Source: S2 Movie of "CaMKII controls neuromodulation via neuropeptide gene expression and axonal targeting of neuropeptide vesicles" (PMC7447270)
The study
The authors culture hippocampal neurons from newborn mice with floxed alpha- and betaCaMKII genes, delete both with Cre-recombinase (DKO) or add inactive Cre as control (WT), and ask what this kinase does in the trafficking and release of dense-core vesicles, which carry neuropeptides and neuromodulators such as BDNF.

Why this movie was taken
It is part of the test of vesicle traffic at the axon initial segment (AIS), the first stretch of the axon. Top panel WT, bottom panel DKO. Neurons express BDNF-mCherry, marking vesicles (apparently yellow), and a BFP-tagged sodium channel domain marking the AIS (apparently blue); the colour key is inferred. After about 5 s of baseline, mCherry at the AIS is bleached with a laser so that vesicles newly arriving there can be seen. Live imaging at 17-18 days in culture, 63x objective, stated rate 1 Hz; printed clock from -5.00 to 179.44 s. No scale bar or direction to the soma is marked.

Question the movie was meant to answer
How do BDNF vesicles move through the AIS after bleaching, and does this differ between WT and DKO neurons?

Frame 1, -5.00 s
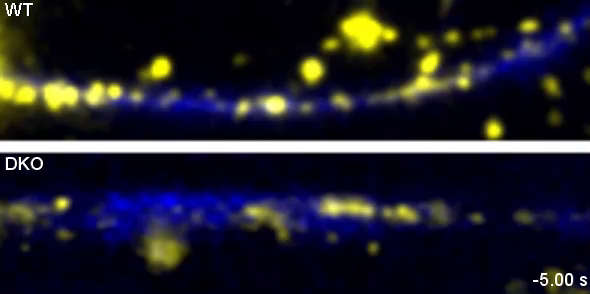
Each panel follows one axon initial segment, the gateway between soma and axon, in a cultured hippocampal neuron. The BFP-tagged sodium channel domain outlines it; in other work such domains are held there by binding ankyrin-G beneath the membrane. Dense-core vesicles bud from the Golgi carrying cargo such as BDNF and must cross this stretch to reach release sites. In other studies, kinesins, notably KIF1A, carry them outward along microtubules and dynein brings them back, with frequent pauses.

Before bleaching, both segments are already loaded with BDNF-mCherry. In the WT axon it forms discrete puncta, some probably single vesicles, plus larger bright accumulations crowded at one end, where a diffuse haze may mean the soma is near. The DKO axon holds dimmer puncta and elongated clusters along its marked segment, so losing CaMKII has not emptied it of cargo. The brightness difference may reflect expression or display scaling in these two cells. Puncta off the segment probably belong to neighbouring neurites or debris.

One frame cannot separate moving from parked vesicles. Bleaching will silence the resident mCherry without removing the vesicles, so that unbleached arrivals from either side reveal ongoing traffic.

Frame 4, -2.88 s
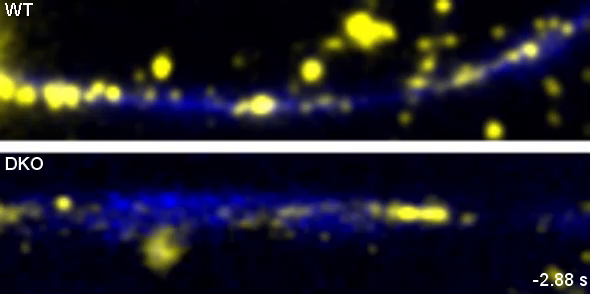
Both axon initial segments are already carrying vesicle traffic before the bleach, so the resident BDNF pool is a mix of moving and parked cargo. In the WT axon, the stretched BDNF-mCherry signal and bright puncta at the far part of the segment shift away from the crowded, presumed somatic end within two seconds. The bright mid-segment punctum instead creeps a short way toward that end, while the large accumulations there stay put.

In the DKO axon, a bright elongated cluster advances progressively along the segment between successive images, while a compact punctum near the opposite end barely moves. Losing CaMKII therefore has not abolished transport here. Such steady, directed displacement suggests motors on microtubules, probably kinesin for the outward WT movement; the DKO cluster's direction relative to its soma is unknown. Its length may reflect several vesicles travelling together, a tubular carrier, or blur during exposure, and its brightening may mean it has caught up with the smaller cluster ahead.

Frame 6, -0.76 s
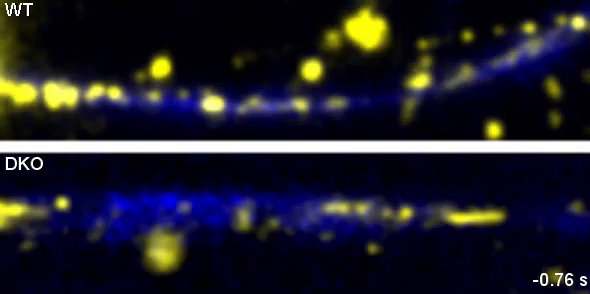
Opposing motor-driven traffic now runs side by side in the WT initial segment. The bright mid-segment BDNF punctum, which had only crept before, makes a sustained run of nearly even steps toward the presumed soma, leaving dimmer vesicles behind. The bright far punctum meanwhile continues outward. If the soma is where we think, dynein probably drives the first and a kinesin the second. The large accumulations near the soma remain parked, so some cargo here is paused or held in larger compartments.

In the DKO axon, the elongated cluster keeps its direction and covers more ground in the second step than the first, perhaps as motor engagement changes. The small punctum ahead is no longer separate, consistent with being overtaken. Dimmer puncta remain behind the cluster, and BDNF signal builds at the opposite end, suggesting more cargo is arriving there. Fast transport is therefore possible without CaMKII, but two axons cannot show whether its frequency or speed differs.

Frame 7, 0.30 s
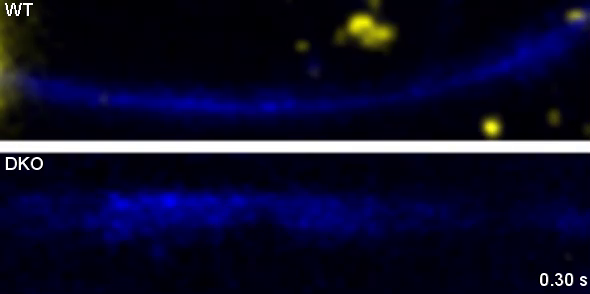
The bleach has silenced the BDNF-mCherry in both initial segments within about one second, too fast and uniform for transport or release to explain. The moving puncta and the parked accumulations near the presumed WT soma vanish together, leaving barely a trace. The sodium channel domain still marks both segments, so the axons look intact. The vesicles are probably still there, with motors carrying them unseen. Because BDNF-mCherry is enclosed in each vesicle, it should not diffuse back like a cytosolic protein. Bright puncta should therefore mean unbleached vesicles arriving.

The WT neuron keeps visible sources at both ends: the haze at the presumed soma and a dimmed punctum at the far end. Some off-axis material also survives. The DKO panel loses nearly all its signal, including the round off-axis body, so its new vesicles must come from outside the view. A later first arrival there could partly reflect that longer route rather than slower transport.

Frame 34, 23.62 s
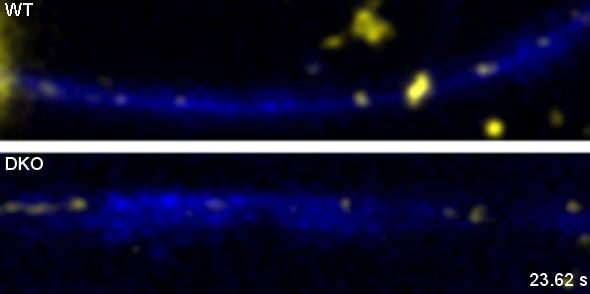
Unbleached vesicles are refilling both initial segments from both ends, so two-way traffic continues with or without CaMKII. In WT, a BDNF punctum enters the far part by about 3.5 s and runs inward to mid-segment by 12 s, probably pulled by dynein. Others appear beside the presumed soma by 7.7 s and spread outward, as expected of kinesin-driven export; one runs steadily from about 10 to 17 s and nearly reaches the neurite crossing.

The DKO axon receives its first cargo at one end at 4.5 s, only about a second after WT, so there is no clear delay to explain. Two dim vesicles run from that end in single file, and the leading one probably reaches the far third by 16 s, at a pace close to that of the WT runner if the two panels share a scale. An elongated train builds up behind them from about 9 s, while vesicles enter from the opposite end from about 11 s and run the other way.

The WT segment also crosses another neurite, where elongated BDNF carriers shuttle along an oblique path. The brightest body now at that crossing climbed this path between 19 and 22 s, when an inward axonal vesicle also ran into it, so it is mainly crossing cargo and not safe evidence of recovery.

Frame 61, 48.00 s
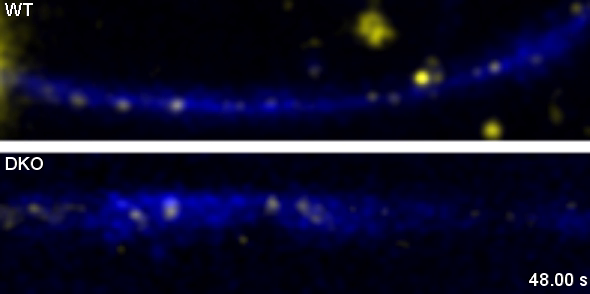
Unbleached vesicles now cross both initial segments, mixing runs with pauses, so neither axon blocks passage. In WT, what appears to be a single bright BDNF punctum runs inward through mid-segment from about 30 s, hesitates at 31 to 33 s, then runs on until 42 s and stops about a third of the way out from the presumed soma, where it still sits at 48 s. Dynein probably drives the run, with motor disengagement or tethering causing the stop; in other work, myosin-V recruited to kinesin-driven cargo was enough to arrest it in this segment [PMC5581344]. Another punctum, just inward of the neurite crossing, hardly moves throughout. The brightest body stays at the crossing, slightly off the axon, so it is more likely cargo of the crossing neurite.

In DKO, a bright vesicle leaves the end that holds the train and runs most of the segment between 25 and 35 s, through slower cargo. Against it comes a burst from the opposite end: puncta gather there by 30 to 33 s, run along the segment as a loose group, and by 48 s lie in pieces mid-segment while that end dims. The train itself mostly lingers until 32 s, then breaks into puncta that edge inward. Fast two-way transport thus persists without CaMKII, though too few vesicles are followed to compare rates.

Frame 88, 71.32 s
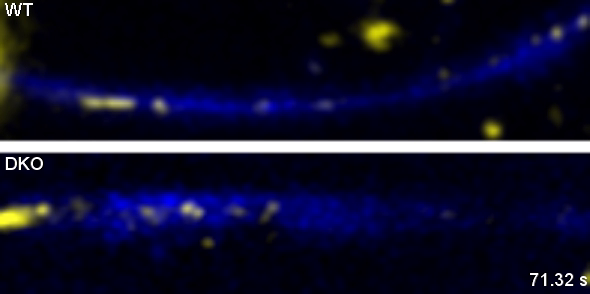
Cargo of the crossing neurite moves both ways past the WT axon. The brightest body, parked at the crossing at 51 s, slips off the axon along the oblique path by 53 s, and a rod-shaped BDNF carrier then comes the opposite way, spans the axon at 55 to 56 s and leaves on the other side by 57 to 58 s. Both keep to the oblique path, which supports the view that the parked body belonged to that neurite. Within the WT segment, the parked bright vesicle holds until about 56 s, then edges inward to another parked vesicle by 61 s. From this pair one bright vesicle runs into the presumed soma edge by 64 s, as expected of dynein, while what remains shifts slowly outward until 69 s. A mid-segment punctum barely moves throughout. From 68 s a long carrier enters from the soma side and runs outward, probably by kinesin. Fast single vesicles in this axon stay round, so its length is not motion blur; a tubule or several vesicles in line fit better.

In DKO, mid-segment cargo mostly lingers from 51 to 67 s, briefly side by side across the axon, suggesting parallel tracks. A very bright, elongated carrier enters at one end from 68 s. Cargo supply and passage thus continue without CaMKII, in bursts.

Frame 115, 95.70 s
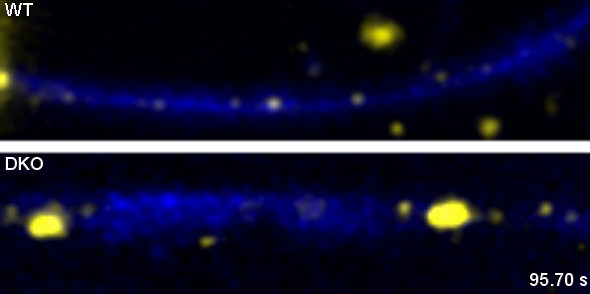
Kinesin-driven export probably explains the clearest WT event: the long BDNF carrier that entered beside the presumed soma runs outward through the whole initial segment, bending with it, and leaves by about 91 s. It goes fastest over the first half, then somewhat more slowly, without visible pausing. It keeps its length throughout most of the run, while single vesicles moving as fast stay round, so it is more likely a tubule or vesicles moving together than a blurred vesicle. Behind it, two single vesicles run against each other: one from mid-segment runs inward from 87 s and reaches the presumed soma by about 94 s, while a brighter one leaves the inner part of the segment, passes it near 89 s and halts at mid-segment from 92 s. The vesicle now parked there therefore probably came from the soma side.

In DKO, the very bright carrier lingers at its end until 83 s and has largely withdrawn by 87 s, so it had not crossed. A large compact body moves in from that end from 92 s, perhaps the same one returning. Another enters from the opposite end at 87 s and moves inward, slowing, with puncta around it. Both look too large for single dense-core vesicles and may be vesicle clusters, or endolysosomes or autophagosomes holding BDNF-mCherry. A mid-segment punctum travels toward this second body while dimming, so two-way traffic persists without CaMKII.

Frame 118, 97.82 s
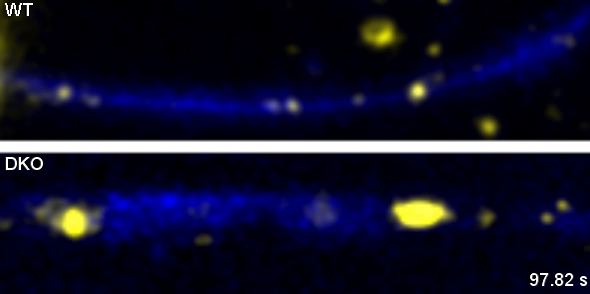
Two streams of BDNF cargo now run toward each other beside the presumed WT soma. One punctum emerges from it and runs outward, probably kinesin-driven, until it overlaps a parked vesicle, while a dimmer vesicle from farther out runs inward, stretching as it goes, as expected of a dynein run. At mid-segment, the brightest vesicle, nearly still before, creeps outward again with a fainter one closing behind it; the next vesicle out stays put. The bright new punctum farther out is probably not export: an off-axis vesicle climbs the oblique neurite to the crossing while another approaches from the other side.

In DKO, the two large bodies move toward each other, so opposite-direction transport of big cargo persists without CaMKII. One jumps inward and then slows, with fainter BDNF around it. The other speeds up and reaches the punctum ahead; contact or overlap is visible, but fusion cannot be shown. Neighbouring puncta lag, so cargoes move independently rather than with bulk axoplasm.

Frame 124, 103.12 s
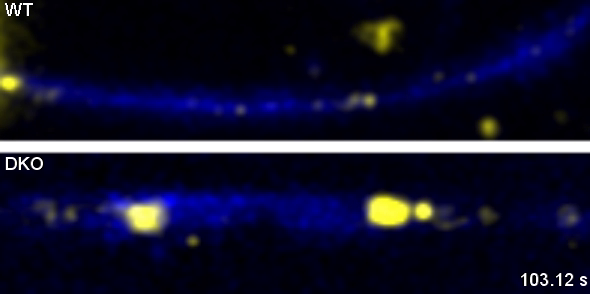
Long runs and stops alternate in the WT initial segment. The BDNF vesicle that has just emerged from the presumed soma gets past the dimmer inward vesicle by about 99 s, runs outward at several times the pace of its neighbours and halts at mid-segment by 102 s, as expected when kinesin pulls and then disengages or cargo is tethered. The inward vesicle probably stops beside the soma. The creeping mid-segment vesicle speeds up after 100 s and draws alongside the parked one farther out. The bright crossing body leaves along the oblique neurite by 101 s, confirming that it was not export. A very bright body appears at the soma edge at 103 s; its route is unseen.

In DKO, the two large bodies keep converging unevenly: one nearly stalls by 102 s, then advances; the other mostly pauses. A paler cluster from mid-segment runs into the pausing body, and a small bright punctum on its outer side merges with it in view, then reappears, favouring passing or transient contact over fusion. Two-way traffic thus continues without CaMKII.

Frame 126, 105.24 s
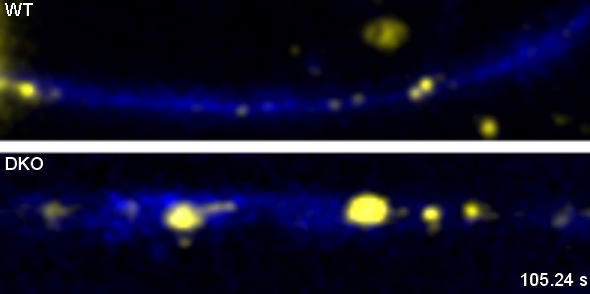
The large DKO bodies probably release or let past smaller BDNF cargo as they travel, which fits a vesicle cluster better than one solid organelle. They keep closing on each other: one slows after its first step while the other, nearly stalled at first, then speeds up. On that second body's outer side, one bright punctum becomes two in a row, and both then move away from it, leaving a faint third close behind. Splitting, budding or overlapping vesicles coming apart could all produce this. A thin carrier also appears ahead of the first body, perhaps a tubule or several aligned vesicles. Such opposed movement argues for separate motors, and it continues without CaMKII.

In WT, a BDNF vesicle leaves its parked neighbour and runs outward at an even pace, as expected of kinesin. At the crossing it meets a brighter punctum that probably came down the oblique neurite, so that one is not export. The body at the soma edge creeps, then advances into the axon, while one mid-segment vesicle stays parked.

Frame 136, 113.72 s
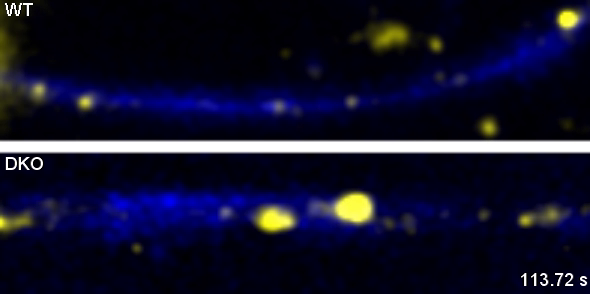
Large DKO cargo lets faster BDNF carriers past, which supports two independent transport systems on the same axon. The thin carrier detaches from the first large body by 106 s and runs ahead to touch the second at 107 s. Similar elongated cargo lies beyond it at 109 s and near the far end by 112 s, about where that pace would put it, so passing without fusion seems more likely than absorption, though the identity is inferred. The large bodies keep converging: one nearly stalls from 107 to 109 s, then runs inward, while the other only creeps, consistent with intermittent motor engagement. More cargo arrives at both ends, so supply continues without CaMKII.

In WT, one vesicle leaves the crossing and runs steadily outward, as expected of kinesin. The soma-edge body enters the segment and halts by 112 s, with another following. The parked mid-segment vesicle shifts outward after 109 s, so parking is reversible. A very bright body enters from the far end, moving inward, probably by dynein.

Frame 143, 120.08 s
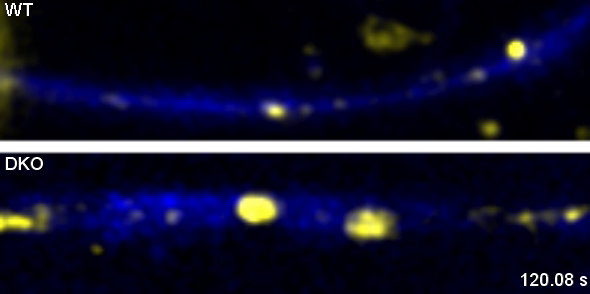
Two large BDNF carriers in the DKO axon pass each other, which argues for separate tracks and motors within the initial segment. They close slowly until 116 s, overlap for about one second, and then separate quickly in their original directions. Each seems to keep its side of the axon and its character, one smooth and bright, the other paler and lobed, so passing is likelier than fusion or rebound, though exchange during contact cannot be excluded. The paler one changes outline and spreads while running, fitting a vesicle cluster or a deformable organelle. Large cargo can therefore cross this segment without CaMKII.

In WT, a bright vesicle from the soma side runs outward, probably kinesin-driven, and reaches the parked mid-segment vesicle by 120 s. The bright far body moves inward unevenly, slowing around 117 to 118 s, while a dimmer vesicle separates from its inner side and gets ahead, probably also by dynein. Another vesicle crosses beneath or above the axon along the oblique neurite between 117 and 118 s and is not axonal traffic.

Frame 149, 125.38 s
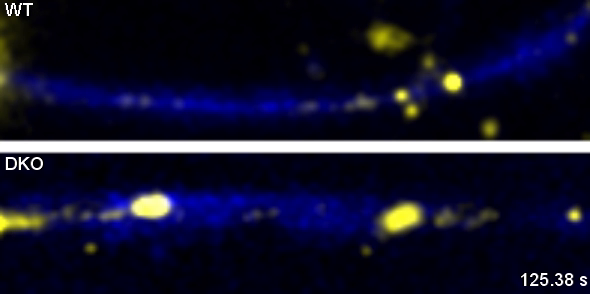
Opposing BDNF traffic passes through the WT initial segment without jamming. The bright vesicle from the soma side meets parked cargo at mid-segment, slows between 121 and 123 s, then breaks away outward, leaving dimmer vesicles behind. A kinesin cargo held briefly by an obstacle or tether could behave this way. The far bright body runs inward more evenly, probably by dynein, while the dimmer vesicle ahead outpaces it and seems to pass the outgoing one between 124 and 125 s. At the crossing, the upper and lower off-axis puncta by 125 s are probably cargo of the oblique neurite.

In DKO, the two large bodies keep separating independently: one runs nearly steadily, while the paler one almost stalls until 123 s, then accelerates, becoming compact and elongated. That change supports a deformable organelle or vesicle cluster under motor pull. A small vesicle appears on its inner side and runs the opposite way, having either passed it or been released. Pausing and restarting therefore persist without CaMKII.

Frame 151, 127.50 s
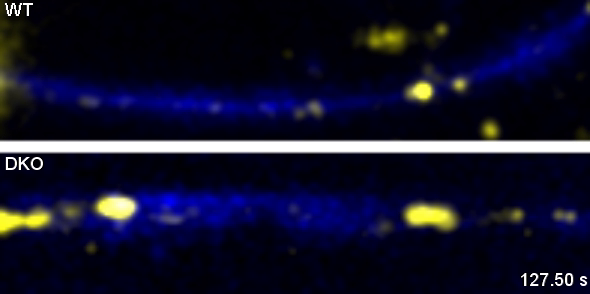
Opposing BDNF cargo passes within the WT initial segment near the neurite crossing. The bright far body runs inward, taking a shorter second step, probably as dynein engagement weakens or traffic hinders it. A smaller punctum on its somatic side overlaps it by 126 s, and a similar one sits on its outer side by 127 s. The spacing suits an outgoing, kinesin-driven vesicle, though its identity is inferred. A new shoulder on the body may be crossing-neurite cargo, since the off-axis punctum beside it disappears. Dimmer vesicles nearest the soma shift inward.

In DKO, the two large bodies keep separating without CaMKII, the one near the brightly loaded end speeding up slightly. The other reaches a smaller vesicle ahead at 126 s, then appears long and bent at 127 s. Overlap, fusion or stretching could explain this, so its lengthening alone is weak evidence of deformation. Beyond it, a punctum probably runs inward while a fresh pair follows from outside the view, so supply continues.

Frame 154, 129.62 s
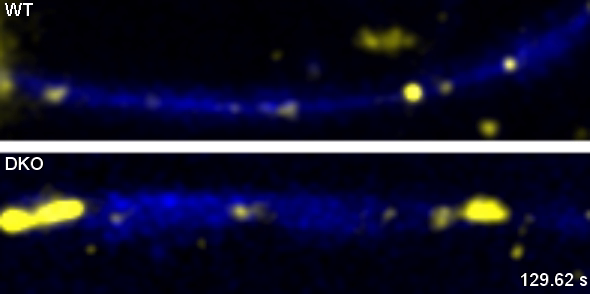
Motors sort the DKO cargo into opposing streams without visible jamming. The large body near the loaded end runs at an even pace and reaches the crowd of BDNF there by 129 s, where overlap or docking cannot be told apart. The other body, long and bent at 127 s, is compact at 128 s, then moves off faster and leaves a dimmer punctum on its inner side. The earlier lengthening was therefore probably overlap with this smaller vesicle passing the other way, though budding remains possible. An elongated carrier behind the first body runs the opposite way, quickly and then more slowly. Such passing continues without CaMKII.

In WT, the vesicle just beyond the crossing runs outward in two nearly equal steps, strengthening the case for kinesin-driven export. The bright body only creeps inward and becomes round as its shoulder disappears, so the shoulder was probably separate cargo. Mid-segment vesicles shift inward, while BDNF puncta appear beside the presumed soma and one probably moves out.

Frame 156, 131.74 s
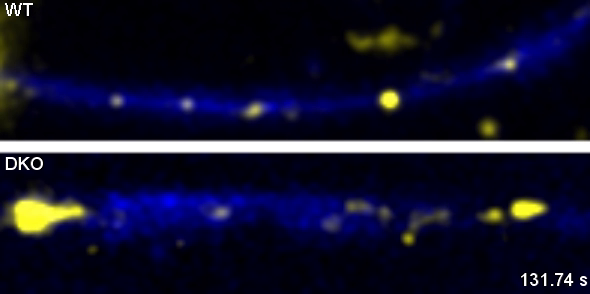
BDNF cargo that travelled as groups is coming apart, each part following its own motors. In DKO, the large body far from the loaded end slows, then speeds up. By 131 s it looks smaller and trails a bright punctum, fitting a vesicle cluster that sheds a member, though an opposing vesicle emerging from overlap is also possible. The elongated mid-segment cargo separates: one part probably runs on at a fairly even pace while the other lingers, then edges toward the loaded end. There the two bright bodies draw into one mass with a taper; overlap or docking is likelier to be claimed than fusion. A punctum along the lower axon margin accelerates toward the loaded end, perhaps in a neighbouring neurite.

In WT, the bright body resumes even inward steps, as expected of dynein, and the mid-segment group also shifts inward, leaving a dimmer vesicle. The outgoing far vesicle halts, and fainter cargo gathers on its inner side. Beside the presumed soma, BDNF puncta probably run outward. Without CaMKII, runs and pauses still alternate.

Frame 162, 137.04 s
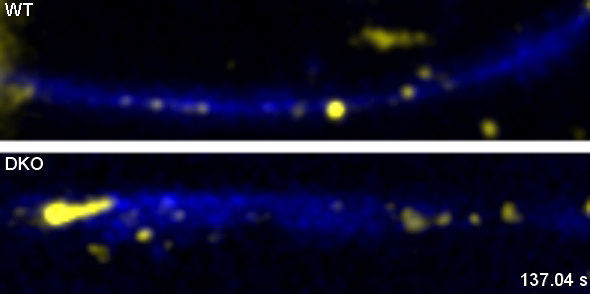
The DKO bodies at the loaded end were passing each other, not fusing. The outgoing one separates by 132.8 s and leaves by about 136 s, while the tapered one first barely moves, then accelerates inward, as if its motors were re-engaging. This settles the earlier overlap-or-docking question against fusion. A small BDNF punctum emerges beside the tapered body and moves inward, perhaps shed or uncovered. The lower-margin punctum runs steadily toward it, and the two probably pass by 137 s, though identities could have swapped. Near the opposite end, the other large body reaches the edge of view, while the cargo behind it strings out and one piece lingers.

In WT, a mid-segment vesicle runs outward, probably by kinesin, and passes the bright body, which moves inward in steps and stalls. The paused far vesicle restarts and exits. Fresh cargo leaves the presumed soma. A punctum reaches the crossing by 136 s and then nearly stops there; one seen just off the axon a second earlier makes the oblique neurite its likelier source, but axonal cargo pausing at the crossing is possible. Passing and restarting thus persist without CaMKII.

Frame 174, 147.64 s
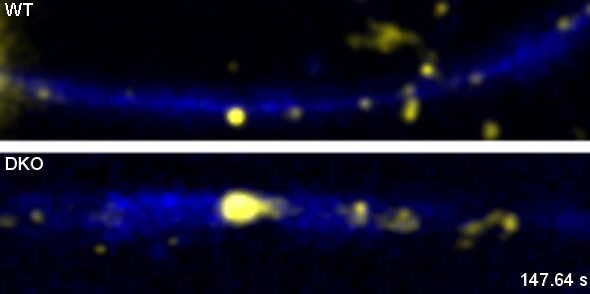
The large tapered DKO body now makes a sustained run through the initial segment, so its engaged motors can haul big cargo without CaMKII. It creeps until 138 s, gathers pace to 145 s, then slows. Its narrow front shortens into a round mass by 143 s, with faint BDNF puncta strung ahead, then tapers again. Either motors stretch a deformable body from its leading edge, or smaller cargo repeatedly moves ahead of it or overlaps it. A small lower-margin punctum, already ahead at 137 s, draws away at roughly twice its pace, while a carrier entering from the opposite end travels steadily toward both. The arched shape by 147 s may be that carrier overlapping the punctum.

In WT, the bright body runs toward the presumed soma from 138 to 142 s, pauses, then resumes. Cargo from the soma side probably passes it by 142 s. That group then comes apart: one vesicle lingers while others run outward, probably by kinesin. The bright body flashing through the crossing leaves along the oblique neurite, so it is not export.

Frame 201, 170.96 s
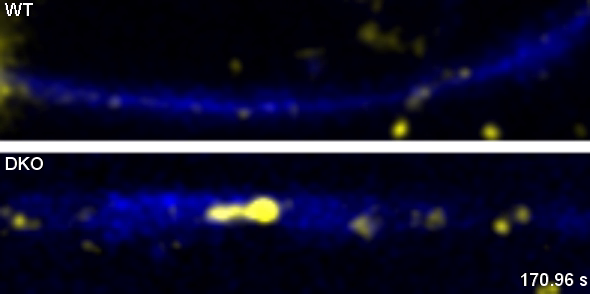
Dynein probably completes a return trip in WT: the large BDNF body creeps toward the presumed soma until about 156 s, then runs roughly five times faster, reaches the soma edge by 163.5 s and is gone from the axon by 165 s. Entry into the soma is likely, though its fate inside is unseen. Dimmer mid-segment cargo mostly lingers, and a bright body crosses the axon along the oblique neurite between 159 and 163 s, so it is not axonal traffic.

The big DKO body advances until 151 s, stalls for about 13 s, then reverses from about 165 s and stops again by 168 s. This suggests opposing motors on one cargo, with the dominant set switching; in a purified system, dynein and kinesin on one vesicle are enough for runs, pauses and reversals [PMC10662051]. Tethering could also explain the stall. Its taper flips to the new leading side between 163.5 and 164.6 s, just before the round mass moves, supporting motor-led stretching, but a small punctum already waited there, so the bright lobe may be separate cargo joining or overlapping. Smaller vesicles still appear on both sides while it stalls, so it does not visibly plug the axon. Bidirectional motion and reversal thus remain possible without CaMKII.

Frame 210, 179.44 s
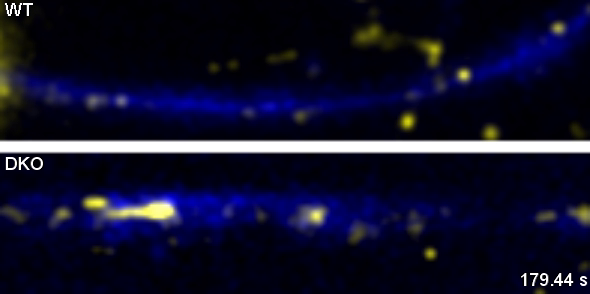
Opposing motors still move the big DKO body in bursts, now back the way it came, so the earlier reversal was a sustained change of direction. It jumps by 173 s, stalls until about 176 s, then runs. Its thin leading part lengthens as the run begins and the round mass follows, which favours motors pulling a deformable carrier or linked vesicles from the front. Another elongated BDNF carrier approaches and reaches the body's tip by 179 s, where they overlap or touch. From the opposite side, a bright punctum runs steadily inward, probably reaching slower cargo.

In WT, what is probably one mid-segment vesicle alternates similarly: an inward run, a pause from 173 to 175 s, another run, then a stop near the soma side, as expected of intermittent dynein. A far vesicle slows as it joins a parked one and overlaps it, while a brighter one enters behind.

Runs, pauses and passage through the initial segment thus persist without CaMKII in this axon. One axon per genotype cannot settle rates.

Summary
The axon initial segment is a busy two-way corridor, and motors on microtubules carry BDNF cargo through it in runs and pauses. Before bleaching (-5 to -0.8 s), both axons held moving and parked cargo. The bleach silenced this pool by 0.3 s, so later bright puncta mostly report arrivals. The first reached WT at about 3.5 s and DKO at 4.5 s, and both axons were fed from both ends by 8 to 11 s. In WT, one punctum ran inward from 30 s and parked a third of the way out by 42 s; a long carrier crossed outward from 68 to 91 s. A large body entered about 112 s, reached the soma edge by 163.5 s and was gone by 165 s. In DKO, one vesicle crossed most of the segment from 25 to 35 s; large bodies converged from about 95 s and passed each other at 117 s; another advanced until 151 s, stalled, reversed from 165 s and ran on at 179 s. Outward runs fit kinesin and inward runs dynein, but motors were not labelled and the DKO soma side is unknown.

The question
The movie answers this partly. It clearly shows how BDNF cargo moves: it enters from both ends, runs, pauses, restarts and passes opposing cargo (WT, 12–48 s, 87–93 s and 120–127 s; DKO, 105–137 s). Without CaMKII, this axon still admits and transports cargo in both directions, so the kinase is not strictly required for passage.

No clear difference in entry or pace is visible: first arrivals are one second apart, and early single vesicles run at similar pace if the panels share a scale. Until about 95 s, mid-segment BDNF signal is back to about 0.1–0.3 of its pre-bleach level in both; the later DKO rise comes with its large bodies. The display saturates, so these fractions are rough. Whether speed, number or pausing differs between genotypes is not settled. There is one axon per genotype, with unequal starting brightness, unknown DKO orientation and a neurite crossing the WT segment. Tracking many axons blind to genotype is needed.

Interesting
1. Very large BDNF bodies travel the DKO axon from about 87 s, stretching or shedding puncta; they cover roughly three times the area of the largest body seen running in the WT axon, or more, if scale and display match. They may be vesicle clusters, endolysosomes or autophagosomes. That they exceed single vesicles is fairly sure; their identity and any genotype link are not. Test with LAMP1, LC3 and a second vesicle-cargo marker, or correlative electron microscopy, in both genotypes.

2. One DKO body stalls for about 13 s and reverses from 165 s, its taper flipping to the new leading side just before the mass moves. Opposing motors may share one cargo, which is enough for pauses and reversals in a purified system [PMC10662051]. The reversal is clear; the taper could be overlapping vesicles. Test with faster imaging and acute dynein or kinesin inhibition.

3. The large accumulations near the presumed WT soma have not re-formed by 179 s: signal there stays at about 15% or less of its pre-bleach level, though traffic passes through. They may be a slowly exchanging, tethered pool; in other work myosin-V can arrest kinesin-driven cargo in this segment at actin-rich spots [PMC5581344]. Confidence is moderate, because bleaching may also have depleted visible supply. Test with photoconvertible BDNF and longer imaging, with actin disruption to probe tethering.

